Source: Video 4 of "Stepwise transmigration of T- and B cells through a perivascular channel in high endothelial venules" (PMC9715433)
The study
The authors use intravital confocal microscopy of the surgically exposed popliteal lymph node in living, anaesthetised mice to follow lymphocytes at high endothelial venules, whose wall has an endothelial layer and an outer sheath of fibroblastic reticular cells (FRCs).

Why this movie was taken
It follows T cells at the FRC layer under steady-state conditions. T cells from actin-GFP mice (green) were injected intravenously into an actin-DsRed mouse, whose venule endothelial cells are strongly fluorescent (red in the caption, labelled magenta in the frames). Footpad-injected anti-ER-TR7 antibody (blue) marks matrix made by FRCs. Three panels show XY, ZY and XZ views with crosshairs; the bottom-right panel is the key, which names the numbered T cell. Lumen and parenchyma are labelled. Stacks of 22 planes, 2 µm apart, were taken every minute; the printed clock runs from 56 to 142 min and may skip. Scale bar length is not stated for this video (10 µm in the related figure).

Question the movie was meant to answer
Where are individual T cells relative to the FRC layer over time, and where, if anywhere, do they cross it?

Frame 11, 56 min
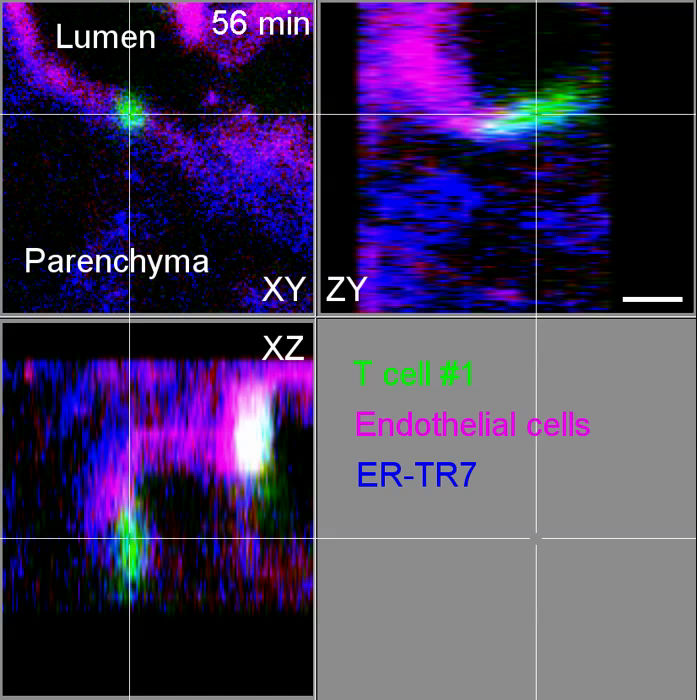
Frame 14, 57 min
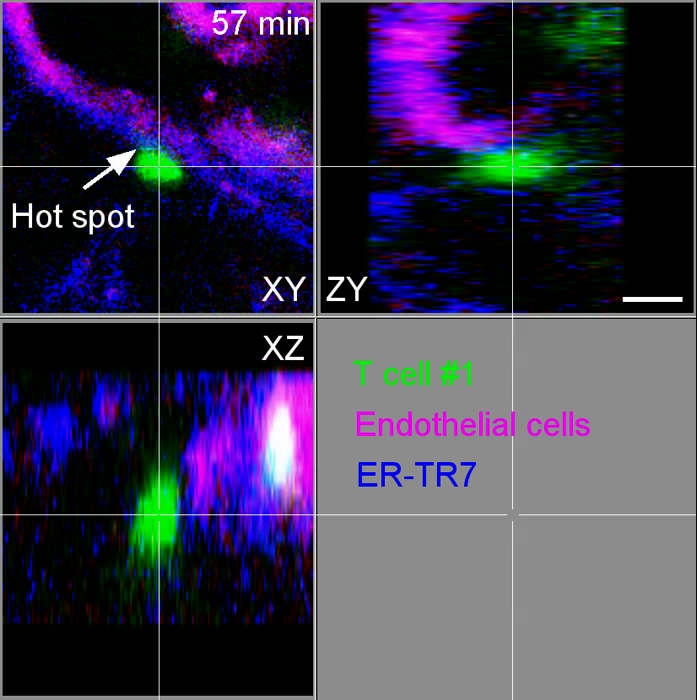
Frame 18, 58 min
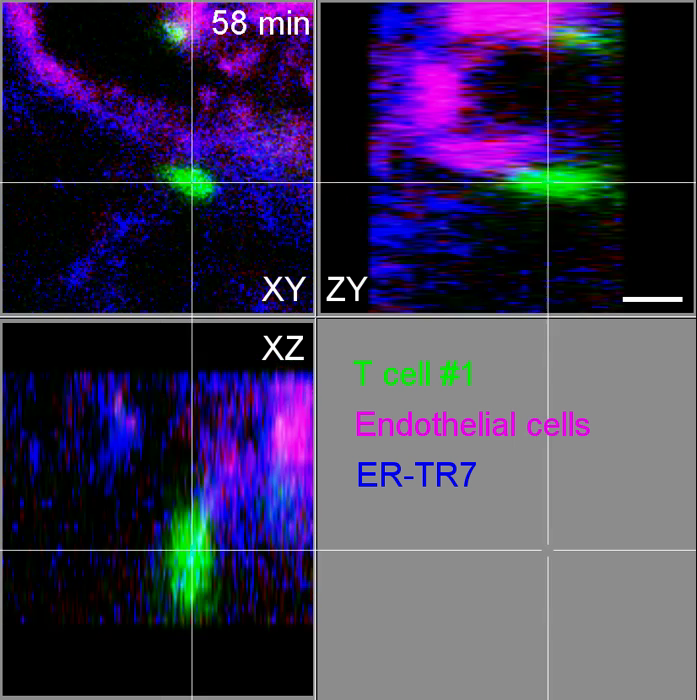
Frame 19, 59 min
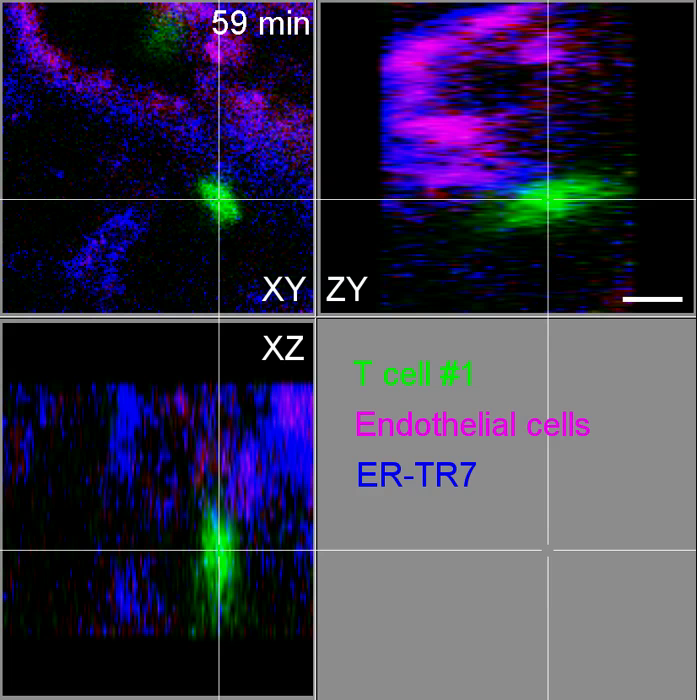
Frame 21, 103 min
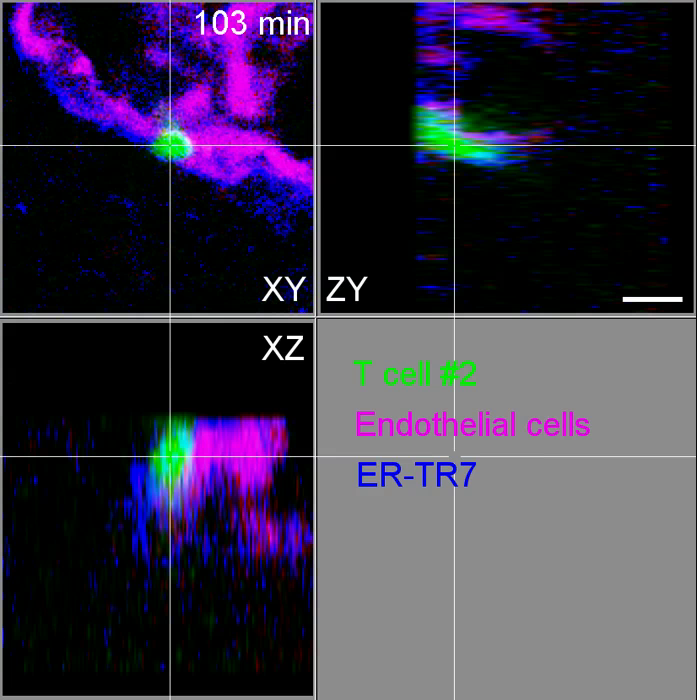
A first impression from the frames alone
Two T cells 82 min apart use nearly the same wall position and a similar route to the exit. Seen: #1 at 56 min and #3 at 138 min lie within about 3 µm of each other (bar taken as 10 µm). Both then shift outward, in the same direction along the wall, and shallower before or during exit. Inference: the shared feature may be a whole path inside the wall (a channel between endothelium and FRCs, a basement-membrane groove or an endothelial entry site) and not only a hole in the FRC layer. Two selected cells cannot exclude coincidence.

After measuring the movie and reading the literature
Shared exit seen; shared route not established
In this movie 2 of 3 followed T cells sat within a few micrometres of each other in the vessel wall a minute before their marked exit frame, 82 minutes apart, but the third came in from elsewhere, so a common exit area is seen while a common route through the wall is not established.

Lymphocytes entering a lymph node cross the venule endothelium, crawl in the narrow space beneath it, and leave through the FRC sheath. The question was whether two T cells, 82 min apart, reuse a route in that space and not only an exit.

The decisive test is missing: every track in the wall, unselected, compared with randomly shifted tracks. These edited clips cannot supply it, and no label shows the basement membrane. Any channel or groove is untested.

The seen part holds for 2 of 3 cells. #1 at 56 min and #3 at 138 min are 3.1 µm apart, or 2.6 µm after correction for wall shift in XY. Precision is limited: cells appear about 21 µm long in depth, depth was aligned by hand, and residual wall shift in XY is about 4 µm. Both step outward and shallower, but there is one step per cell; the 31° agreement is no better than the 33° between #1 and #2, and #3's depth at 139 min is ambiguous.

The third cell speaks against one obligatory track: one frame before its labelled exit, #2 is 10-13 µm from the others (wall-corrected), having come from the shallow side. In V6, all three pairs of B cells draw together, from 10-19 µm to 2.5-3.6 µm, and B #1 and #3 begin on opposite sides along Y.

Other measurements cut against simple convergence. In V4, only 2 of 3 pairs converge; #1 and #3 go from 2.6 to 6.8 µm, though their stages are not matched. Two of three B cells start 10 µm shallower than their exits. In V8, 4 of 4 named T and B cells come from the same side, by eye in a 20 µm projection. I therefore raised the chance of a preferred approach side. Selection remains a plain alternative: under my random-direction assumptions, some pair of three lies within 3.1 µm in 23% of draws, a given pair in 8%.

The source reports the shared exit (Fig 3B). Its track plots start each cell at its own entry point and pool them, so they do not answer the route question. The nearest other paper opened describes guided neutrophil crawling to shared exits in inflamed venules. Incidentally, two ZY panels in Fig 3B, labelled 56 and 105 min, look interchanged.

Conclusion: a shared exit area, already reported, is seen; a shared in-wall position is seen for 2 of 3 selected T cells; a shared whole route is not supported, and a preferred approach side is open.

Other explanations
1. A preferred approach side or queueing place at some exits, not obligatory: about 25%. For: V4 #1 and #3 (2 of 3), V8 4 of 4 by eye, V6 #2 and #3 in depth (2 of 3). Against: V4 #2, V6 #1 v #3. No random-track control; wall shape alone could produce it.
2. Obligatory discrete channel or groove: about 4%. Against: V4 #2 and V6 #1 v #3. No membrane label, so untested directly.
3. Shared endothelial entry site: about 3%. For: Fig 3B shows #1 faintly near the same place at 55 min. Entry of none of the 3 V4 cells is shown; at 137 min a bright unarrowed cell lies right of the exit and may or may not be #3.
4. Registration artefact creates the closeness: about 3%. XY-corrected distance stays 2.6 µm, but depth error is unmeasured.

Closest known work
PMC9715433 (source, opened): multiple T cells leave through one FRC site, same data; it does not compare approach routes cell by cell in the parts read. PMC9672103 (opened, passages): nearest other paper; neutrophils in TNF-inflamed venules crawl along pericyte processes toward mast cells and leave at shared hotspots, with straighter paths near mast cells. Same: guided crawling beneath the endothelium to a shared exit. Different: cell, tissue, inflammation. PMC3448630 and PMC7237890 seen as abstracts only: basement-membrane low-expression regions and pericyte gaps for neutrophils; perivascular stromal pathways for spleen T cells. The 'exit ramps' original (source reference 11) was not found in search or opened. Left as new: only the possible reuse of a pre-exit position by 2 selected T cells, not established.

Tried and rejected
Phase correlation failed on a version argument and was replaced by cross-correlation with a known-shift control. XZ stack edges were unreliable in dim frames; ZY edges used. The automatic centroid of #1 at 57 min was affected by overlays and replaced by a value near the crosshair. My first claim that #2 was 15-17 µm from the others was not time-matched; it is replaced by 10-13 µm. Wall correlations in V6 between distant times are only 0.67-0.78, so its corrections are approximate. V8 was not tracked in 3D. V3 and V1 were not used as tests.

